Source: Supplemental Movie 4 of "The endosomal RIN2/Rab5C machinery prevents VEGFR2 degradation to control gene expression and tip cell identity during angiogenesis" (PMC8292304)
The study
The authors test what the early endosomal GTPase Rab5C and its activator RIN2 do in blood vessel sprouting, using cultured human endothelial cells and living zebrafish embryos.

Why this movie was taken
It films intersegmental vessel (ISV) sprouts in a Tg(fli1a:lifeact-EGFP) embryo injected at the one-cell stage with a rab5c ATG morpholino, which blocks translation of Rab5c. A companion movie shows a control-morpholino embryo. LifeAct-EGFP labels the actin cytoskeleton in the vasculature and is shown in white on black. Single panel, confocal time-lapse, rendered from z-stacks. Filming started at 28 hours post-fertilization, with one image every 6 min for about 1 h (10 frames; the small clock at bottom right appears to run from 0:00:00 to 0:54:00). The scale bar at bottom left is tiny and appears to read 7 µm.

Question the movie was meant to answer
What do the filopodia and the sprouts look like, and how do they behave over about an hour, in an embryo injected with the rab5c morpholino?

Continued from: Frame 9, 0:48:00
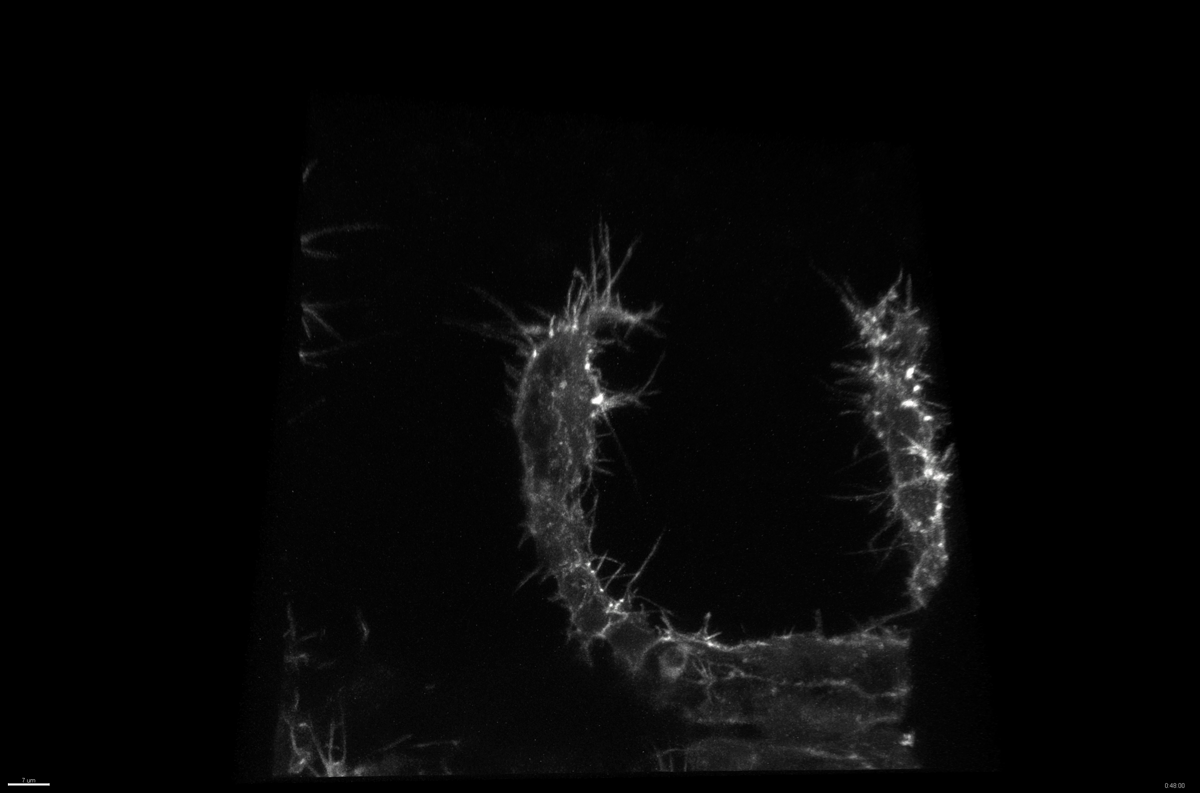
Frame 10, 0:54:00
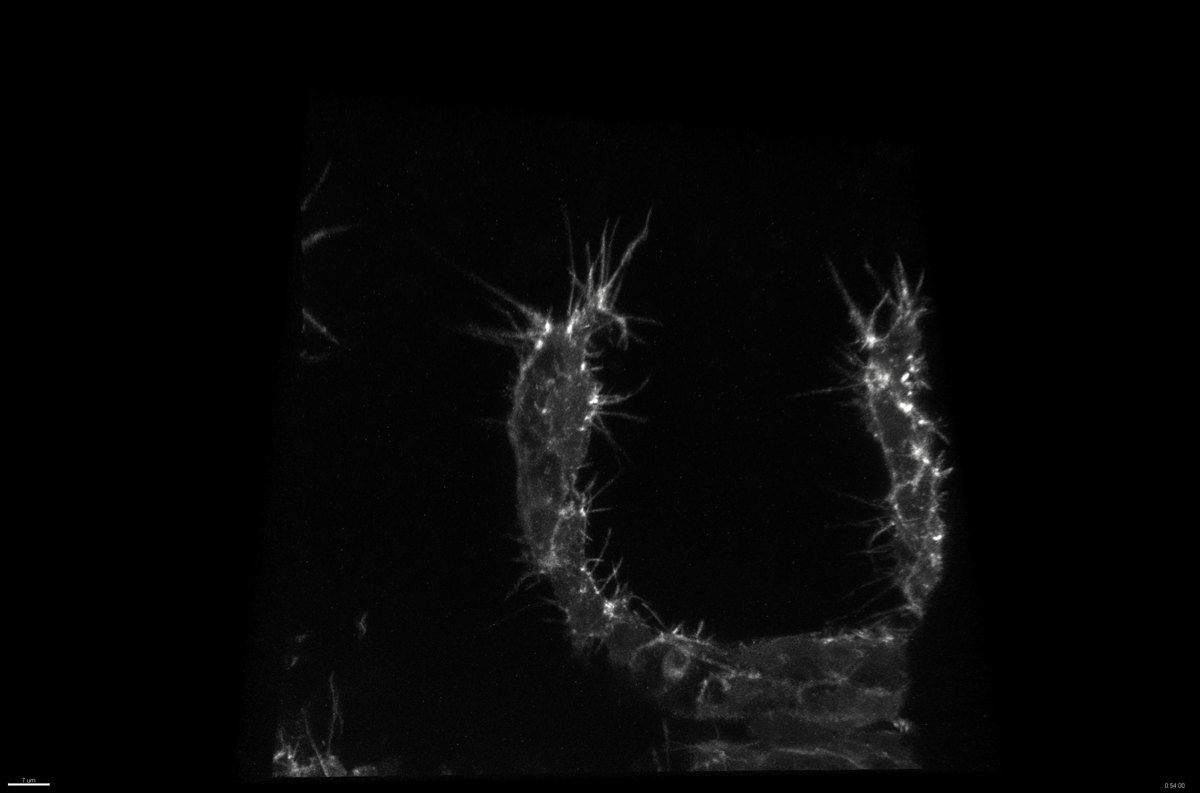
The central tip cell is swapping its thick arm for longer individual filopodia on both sides. The arm facing the posterior neighbour has collapsed to a hooked remnant bearing thin filopodia, while a stout dorsal filopodium beside it has grown to roughly 17 µm. On the tip's opposite, anterior side, a lateral filopodium now reaches about 28 µm, roughly twice the longest seen there six minutes ago. The brush below the arm has opened into separate filopodia and its actin focus has weakened, so the coalescence I described was transient.

The posterior neighbour has filopodia converging on a new actin focus near its tip, a new one about 12 µm long reaching toward the central sprout without contact, and more along its lower stalk. Its transverse actin line persists but is bent, which strengthens the junction reading. The straightened filopodium at the central stalk base is gone.

Across the hour, these knockdown cells kept rebuilding filopodia along tip, stalk and aorta, yet the central sprout's body did not clearly advance. The central control sprout did not advance over its hour either, so the standstill alone is no sign that Rab5C loss uncouples protrusion from migration.

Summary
Endothelial cells sprout from the aorta behind a tip cell, normally guided by VEGF and repulsive cues. Filopodia grow by actin assembly, probe and adhere, although zebrafish endothelial cells can migrate without them (PMC11841990). Rab5C routes internalised membrane proteins into early endosomes, so its knockdown could alter receptor, integrin or cadherin trafficking.

Here the central sprout stood about 50 µm above the aorta at 0:00, with a blunt tip and filopodia on tip, stalk and aortic wall. The tip cell concentrated actin at its front at 0:12 and then dispersed it, while its fan kept rearranging. Mid-stalk filopodia reached about 20 µm by 0:24 to 0:30, then retracted or disappeared by 0:36. Both neighbours also shed and rebuilt filopodia. From 0:42 to 0:54 actin foci and filopodia clustered on the flank facing the posterior neighbour, while the tip extended an anterior filopodium to about 28 µm. No contact with a neighbour was seen, and the body showed no clear dorsal advance. Loss of aortic signal beside the stalk from 0:42 is probably a change in imaged depth.

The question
The movie answers what filopodia and sprouts do in this embryo. Filopodia are abundant on tip and stalk (0:00), reach about 20 µm (0:24) and 28 µm (0:54), and often appear or vanish between frames six minutes apart (0:30 to 0:36). Net growth near 3 µm per minute matches normal tip cells (PMC11841990). Rab5c knockdown therefore does not abolish filopodium formation or turnover.

The control differs mainly in form. Its central sprout tapers into a slender leading process whose long filopodia, up to about 25 µm, point dorsally, with shorter ones along the stalk; the knockdown sprout stays a broad, blunt column. Filopodia per length of outline were only modestly denser in the knockdown (about 1.4 to 1.8 against 1.1 to 1.6 per 10 µm). Neither central sprout advanced in its hour. This is one sprout of each, possibly at different stages, so it suggests rather than proves a defect. Neither knockdown efficiency nor morpholino specificity is shown.

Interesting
1. Mid-flank filopodia become lopsided: both flanks are similar at 0:00, but by 0:54 they favour the posterior flank (about 9 against 4). Attraction to a neighbour is a weak explanation, because neighbours stand on both sides and the longest tip filopodium points anteriorly. Local Cdc42 activity is possible, but so is the anterior flank leaving the imaged depth. Confidence is low. Test with deeper stacks and three-dimensional counts.

2. The standstill may be a normal waiting point that knockdown prolongs. In the companion long movies, a control sprout crept from about 44 to 51 µm over two hours, then climbed from 60 to 80 µm in ninety minutes; a knockdown sprout reached about 48 µm and stayed near 50 µm for some four hours. The sprout here stands at that height, perhaps the horizontal myoseptum. Confidence is moderate to low: one sprout each, and the knockdown embryo began sprouting later, so general delay is possible. Test with somite-staged embryos, rescue and a myoseptum marker.

3. A small rounded profile persists inside the aorta from 0:24 to 0:54, ring-like from about 0:42. Beside it, a smooth, actin-poor patch edged by actin lines persists at the stalk root. They may be a rounding cell or vesicle, and a cell outlined by its junctions. I am sure of the profiles but not their identity. Test with nuclear, membrane, junction and runx1 reporters.

